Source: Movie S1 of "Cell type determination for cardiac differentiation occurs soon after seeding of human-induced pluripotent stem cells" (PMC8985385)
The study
The authors differentiate hiPS cells (line PENN123i-SV20) toward cardiac cell types with a monolayer protocol using small molecules and growth factors. They combine DNA barcoding, single-cell RNA sequencing and RNA FISH to ask when cells become committed to a cell type.

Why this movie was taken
It is a short live recording of a differentiation well made on day 12, before the cells were fixed in place and probed by single-molecule RNA FISH for cell type marker genes. It documents the state of the living culture, in particular any contractile activity. Cells were grown on Geltrex-coated 8-well chambered coverglass; by this stage the culture has multiple layers of cells. Single panel, greyscale brightfield, 4x objective, Nikon TI-E inverted microscope; no fluorescent marker is shown. No treatment beyond the differentiation protocol is described. No clock or scale bar is visible in the frames supplied; frame interval and duration are not stated.

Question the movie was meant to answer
Is there spontaneous movement in the culture on day 12, and if so, where, how widespread and with what timing?

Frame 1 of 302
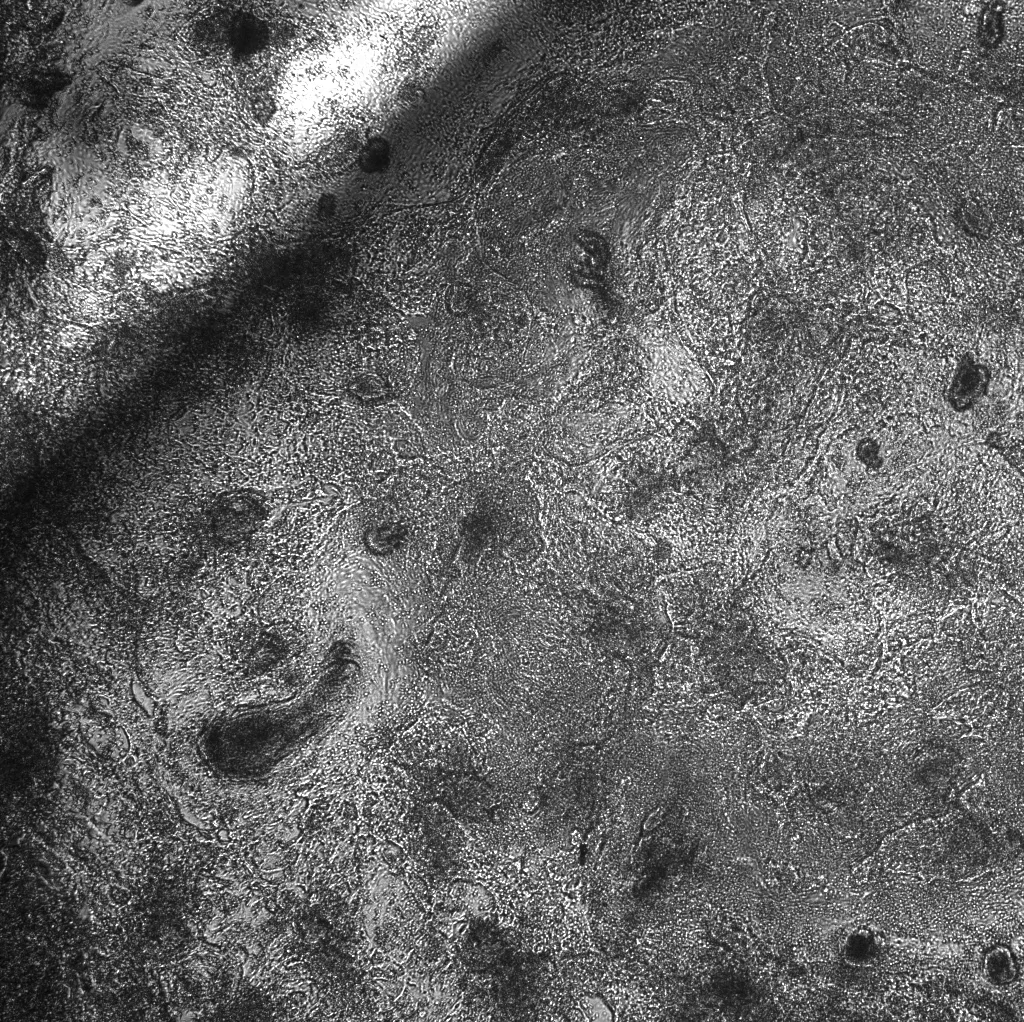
By day 12 the hiPS cells have grown into a confluent, multilayered tissue, and the question is whether any of it has become working heart muscle. In monolayer protocols like this one, growth factors and small molecules usually steer cells through mesoderm to cardiac progenitors, then to cardiomyocytes mixed with non-muscle cells, often fibroblast- or epicardial-like. A beating cardiomyocyte depolarises, calcium enters and triggers further release from the sarcoplasmic reticulum, and sarcomeres shorten. Gap junctions pass the depolarisation on, so coupled cells contract together, while non-muscle neighbours can only be pulled along. The recording therefore tests function before fixation and RNA FISH test identity.

The tissue is uneven: finely granular, tightly packed sheets meet swirling, fibre-like tracts where cells are probably aligned, and dense compact clumps and one curved, thick ridge mark where cells have piled up or the sheet has folded. Rounded dark bodies are probably aggregates or dead cells. The broad dark diagonal band beside a bright zone could be thickened tissue or uneven illumination. Brightfield contrast cannot tell cardiomyocytes from other cells, and one still frame cannot show beating, so this serves as the reference position for any later displacement.

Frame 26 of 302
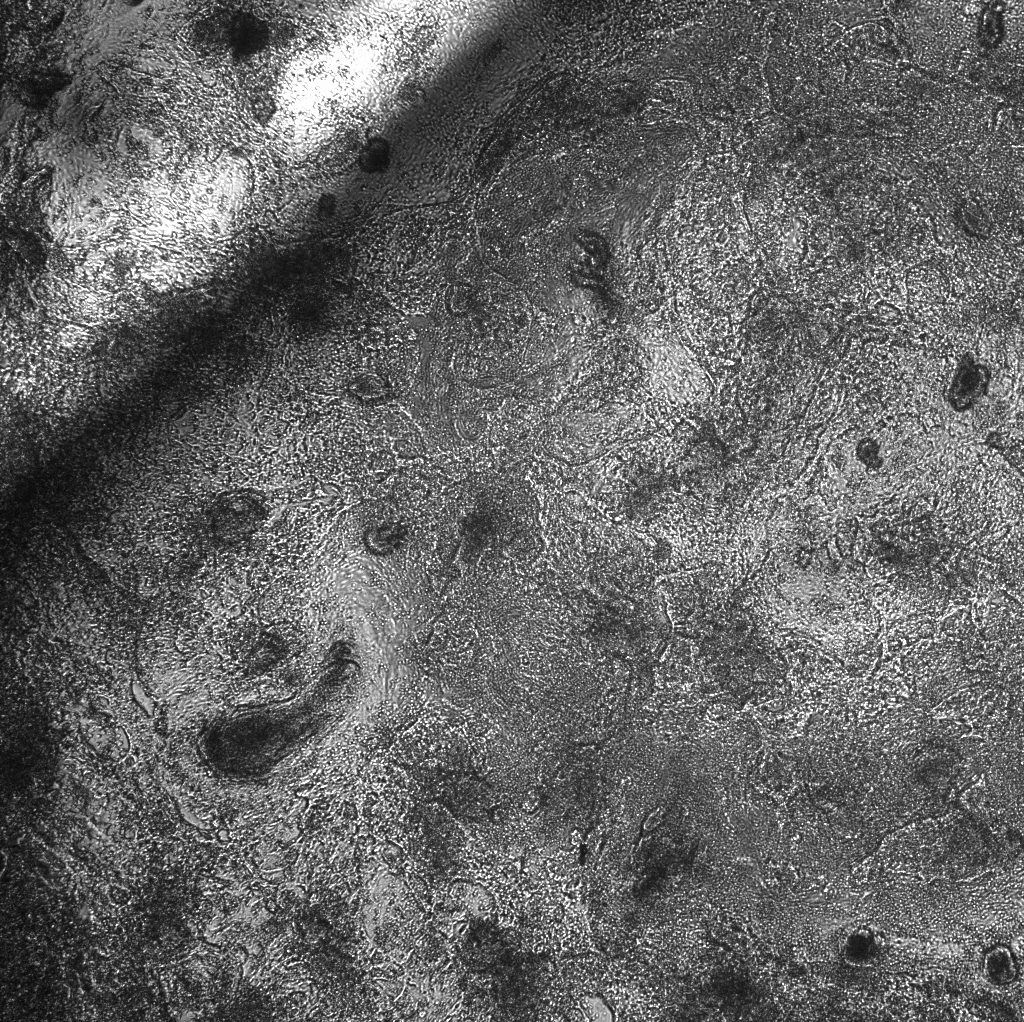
The tissue stayed mechanically quiet over this interval. The curved ridge, the compact clumps, the aligned tracts and the seams between granular sheets all keep their positions and shapes, with no inward pull toward any focus and no stretching of neighbouring cells. A contracting patch of coupled cardiomyocytes would be expected to drag its attached surroundings and then let them recoil.

This does not show that cardiomyocytes are absent. hiPS-derived cardiomyocytes often fire slowly and intermittently, so any present could be relaxed between beats, with calcium pumped back into the sarcoplasmic reticulum. They could also be too immature, too sparse or too loaded by non-muscle layers to move the sheet visibly at this magnification. Because the frame interval is unknown, the length of the quiet period cannot be given, and a brief twitch that fully relaxed could have been missed.

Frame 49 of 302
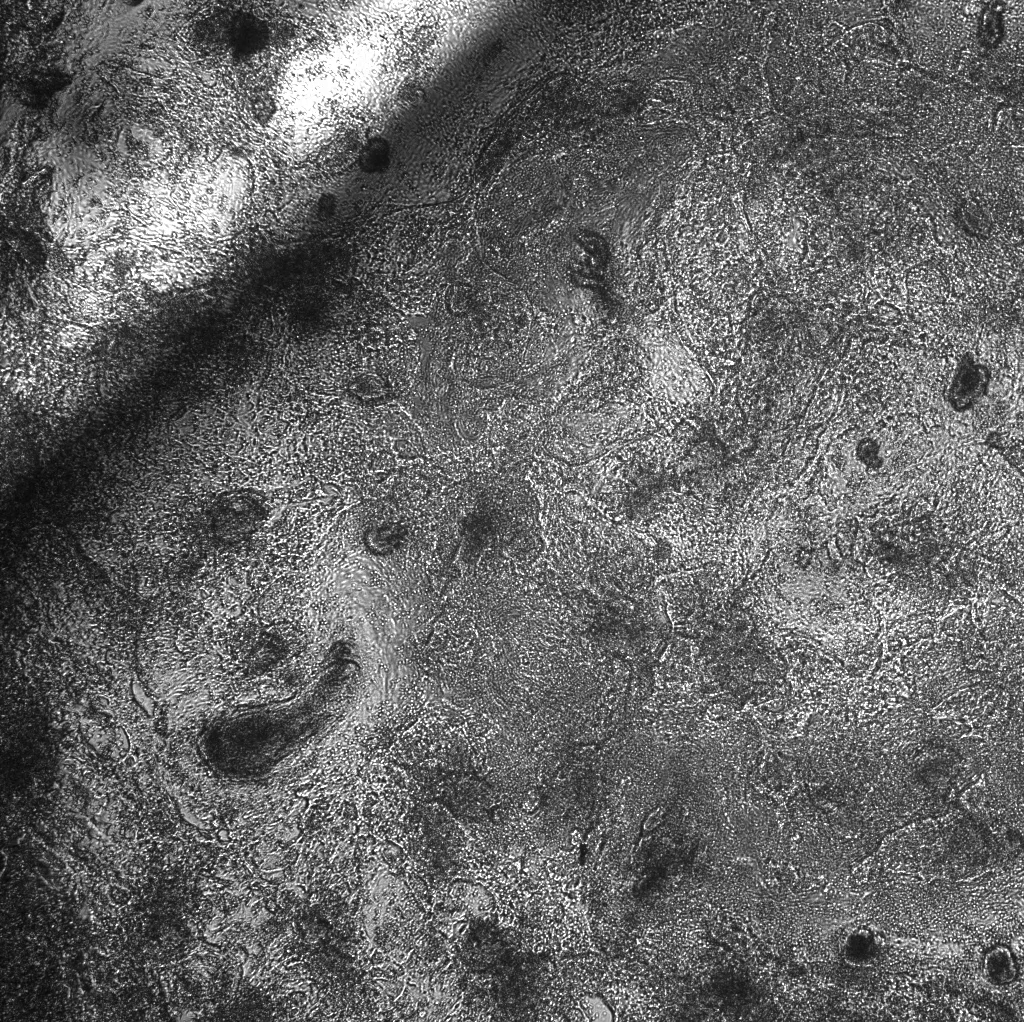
The tissue is still mechanically at rest. The small clumps, the bright seams between granular sheets and the short folds beside the dense patch all keep their spacing, and the curved ridge neither shortens nor bends. No region draws inward and recoils at the moments sampled, so there is no sign yet of a coordinated beat spreading through coupled cells.

This extends the quiet period and makes sustained or slow contraction less likely, including a lasting contracture or non-muscle cells steadily pulling the sheet together. It does not exclude brief twitches between samples. If cardiomyocytes are present, they are probably in a long diastolic pause, waiting for pacemaker-like cells to reach threshold, or are too few to move the thick layers around them. A culture with no contractile muscle in this area would look the same, so only a later beat could separate these possibilities.

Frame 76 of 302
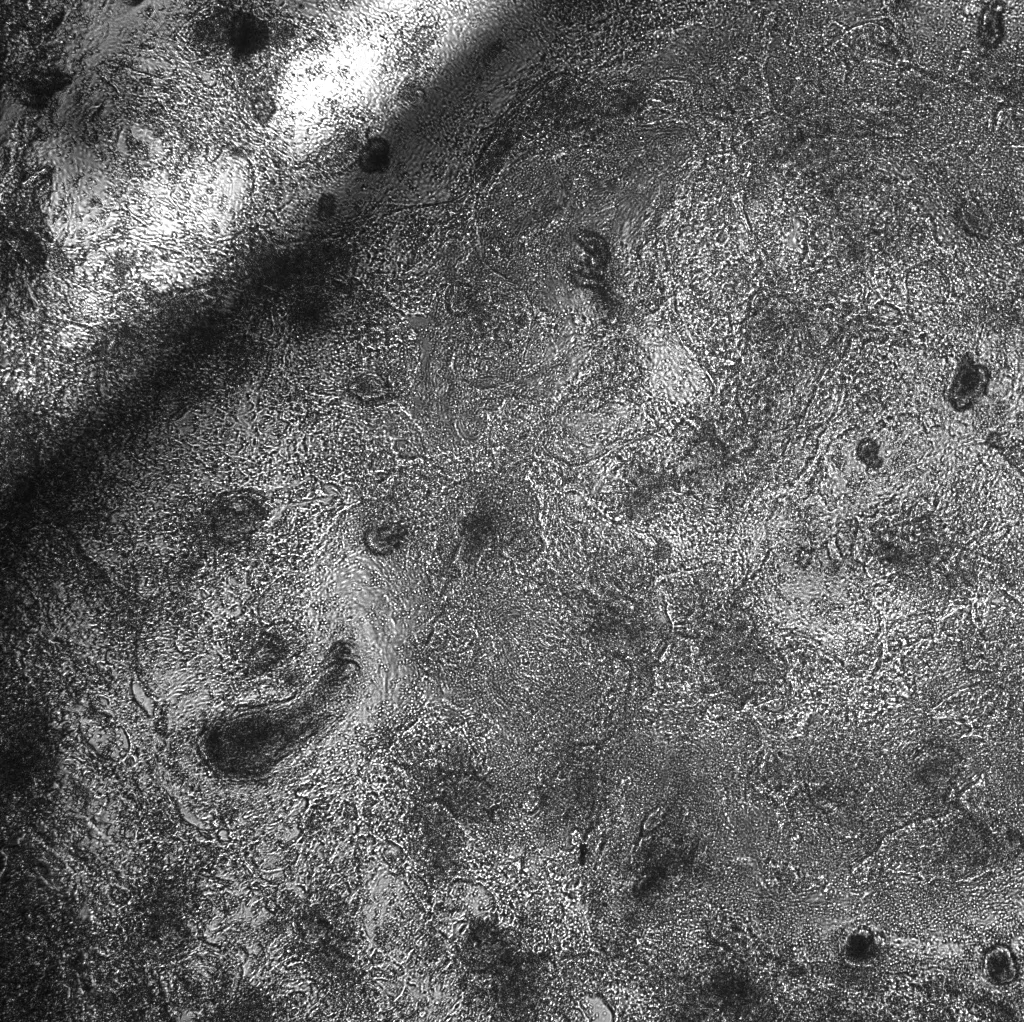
The tissue remains mechanically quiet. In the central area, the seams between granular sheets, the small round body beside them and the dense patch nearby keep the same spacing, and the curved ridge and outlying clumps hold their shape. No patch shortens, drags its neighbours inward and then recoils, so there is still no visible evidence of coupled cardiomyocytes beating together.

This third quiet interval makes frequent, vigorous beating across the sheet less likely, unless each beat is short enough to fall between the moments sampled. Beats that are rare, or confined to a few cells beneath stiff non-muscle layers, remain possible. So does a complete lack of excitable muscle in this area. Stillness reports only on force transmitted to the sheet; it does not show whether cells have switched on cardiac genes, which the later RNA FISH can test.

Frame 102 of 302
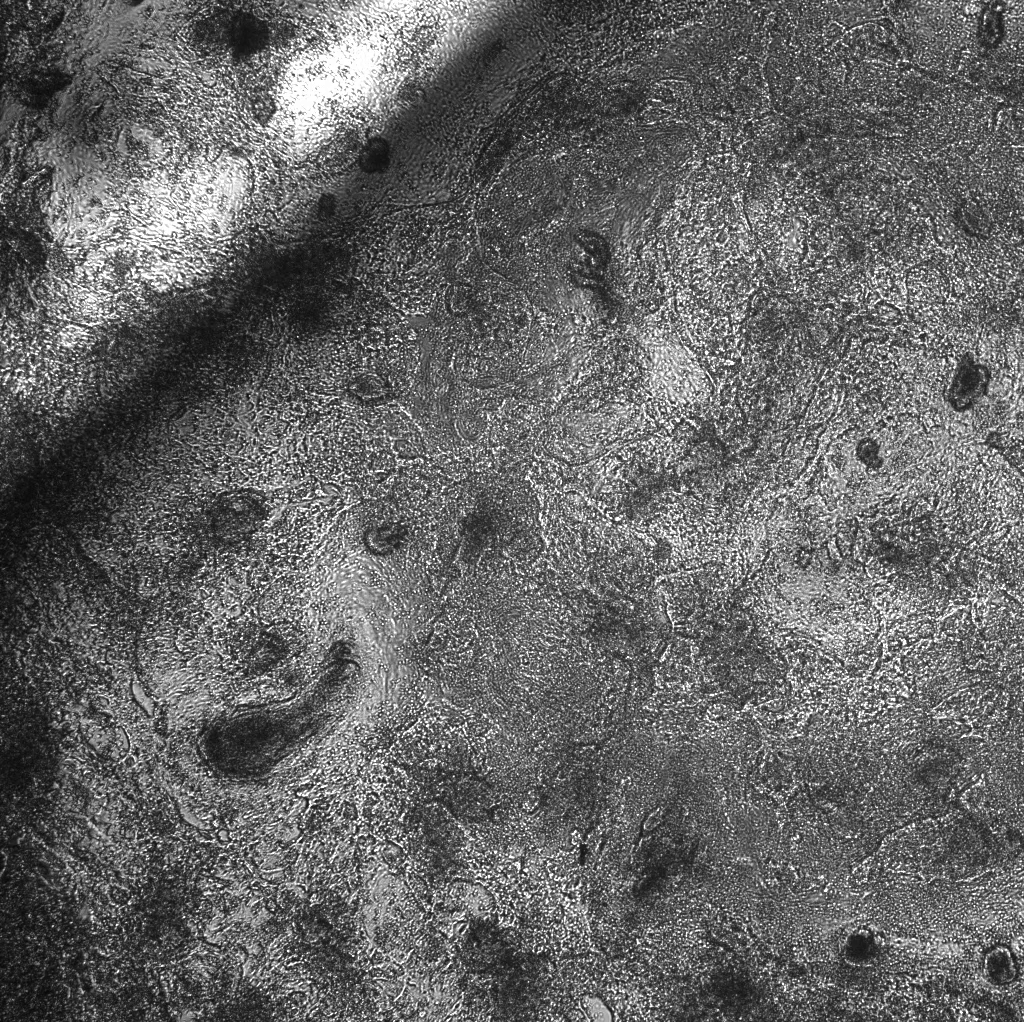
The culture contains working muscle: its first contraction of the recording begins near the end of this interval. The tissue is still through frame 98. From frame 99 a granular patch at the border of the field, on the ridge's side away from the dark band, draws in toward its own centre, and by frame 102 it has reached about four-fifths of its full shift. Cells beside the thick end of the ridge are just starting to move, while the central sheet, the tissue beside the band and the far swirling tract are still at rest.

A local inward pull of this kind fits cardiomyocytes whose sarcomeres shorten after depolarisation and calcium entry, although neither voltage nor calcium is recorded. The staggered start argues against stage drift or refocusing, which would move everything together. Because the earliest motion lies at the border, the impulse probably enters from tissue outside the view, so this patch need not be the pacemaker. The displacement is tiny, so the large landmarks seem to stay put even as the cells around them shorten.

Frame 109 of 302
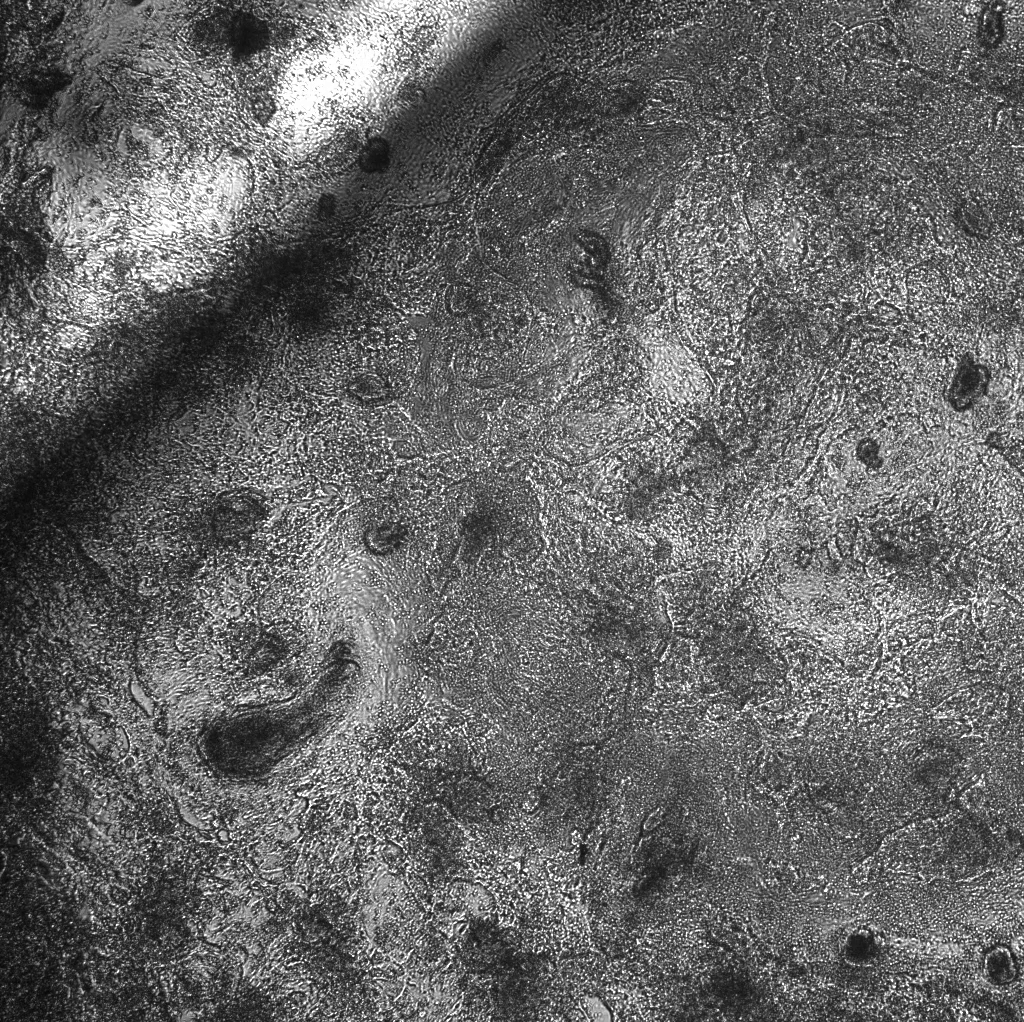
The contraction sweeps across the culture. Cells flanking the thick end of the ridge shorten first, then tissue on both sides of the dark band, then the central sheet just beyond the round body and the granular sheet beside the branching seam. By frame 109 these regions are at roughly three-quarters or more of their full pull, but the swirling tract on the far side of the field has reached only about two-fifths. At several separate foci the surrounding cells move inward, most strongly in the central sheet.

An ordered spread over several frames is what a conducted impulse would produce as gap junctions pass depolarisation from cell to cell; mechanical tugging could help carry motion along but would not readily make each patch gather around its own centre. The curved ridge and the compact clump beside the swirling tract stay still. Muscle therefore seems to lie in the flatter granular sheets, scattered among tissue that is non-muscle or held too firmly to move.

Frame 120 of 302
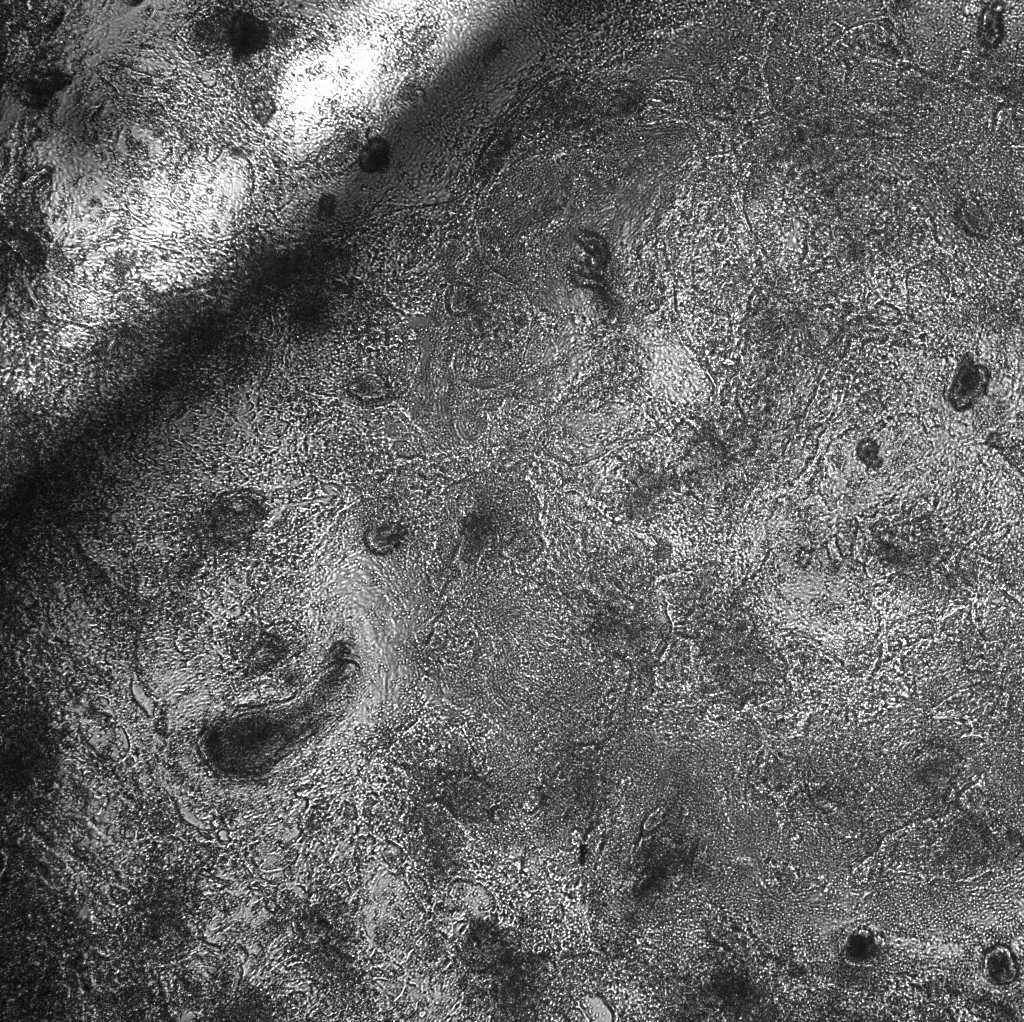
The first beat reaches its overall peak near frame 112 and then begins to relax. At the peak, cells gather toward more than a dozen small foci across about a quarter of the field, on both sides of the dark band. The strongest, in the central sheet, compresses its local area by roughly a tenth. Between foci the tissue is dragged or stretched: the small round body beside the central sheet is pulled a short way toward it, while the curved ridge and its aligned tract stay in place.

Relaxation is staggered, like activation. By frame 120 the border patch that shortened first has almost recovered, while the central sheet and the far swirling tract still hold nearly full contraction. Some cells reverse direction partway through, as would happen if they yielded to neighbours still pulling. In other hiPS-derived monolayers on rigid surfaces, such multiphasic motion has been attributed to neighbouring clusters pulling on one another while unevenly attached below (PMC9299844). The still ridge is probably non-muscle or too stiff to move.

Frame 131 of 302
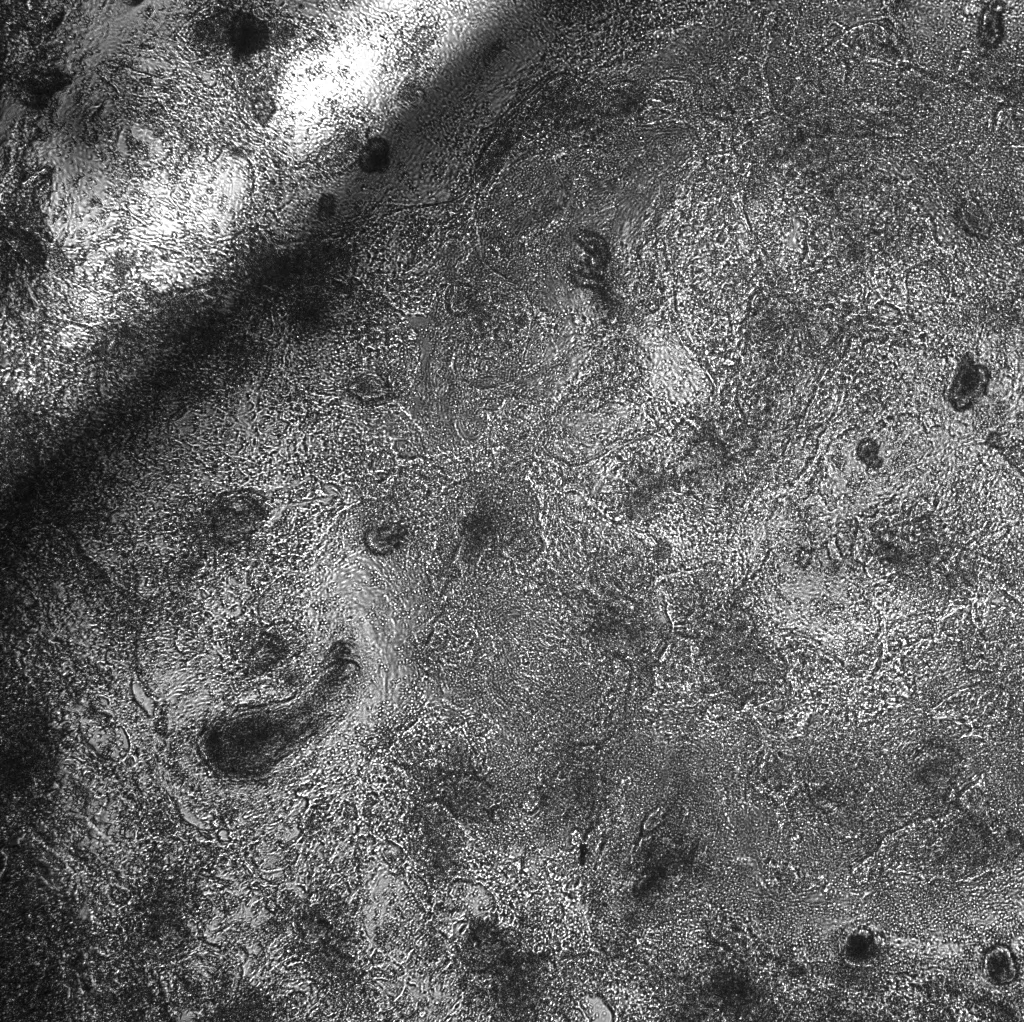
The muscle relaxes, roughly in the order in which it contracted. The tissue around the dark band and the sheet beside the branching seam are mostly back by frame 125, and the central sheet follows a few frames later. By frame 131 most regions retain only about a tenth of their shift, whereas the late-activated swirling tract still keeps about two-fifths. Each patch moves back outward from its focus to where it started, so the shortening is reversible.

Return to the starting position fits pumping of calcium back into the sarcoplasmic reticulum, release of the cross-bridges and elastic recoil of the attached layers; only the recoil is visible here. The far tract lags because it was activated late and also held its contraction for longer. Longer action potentials, slower calcium removal or looser attachment could each explain that extra hold, and movement alone cannot separate them.

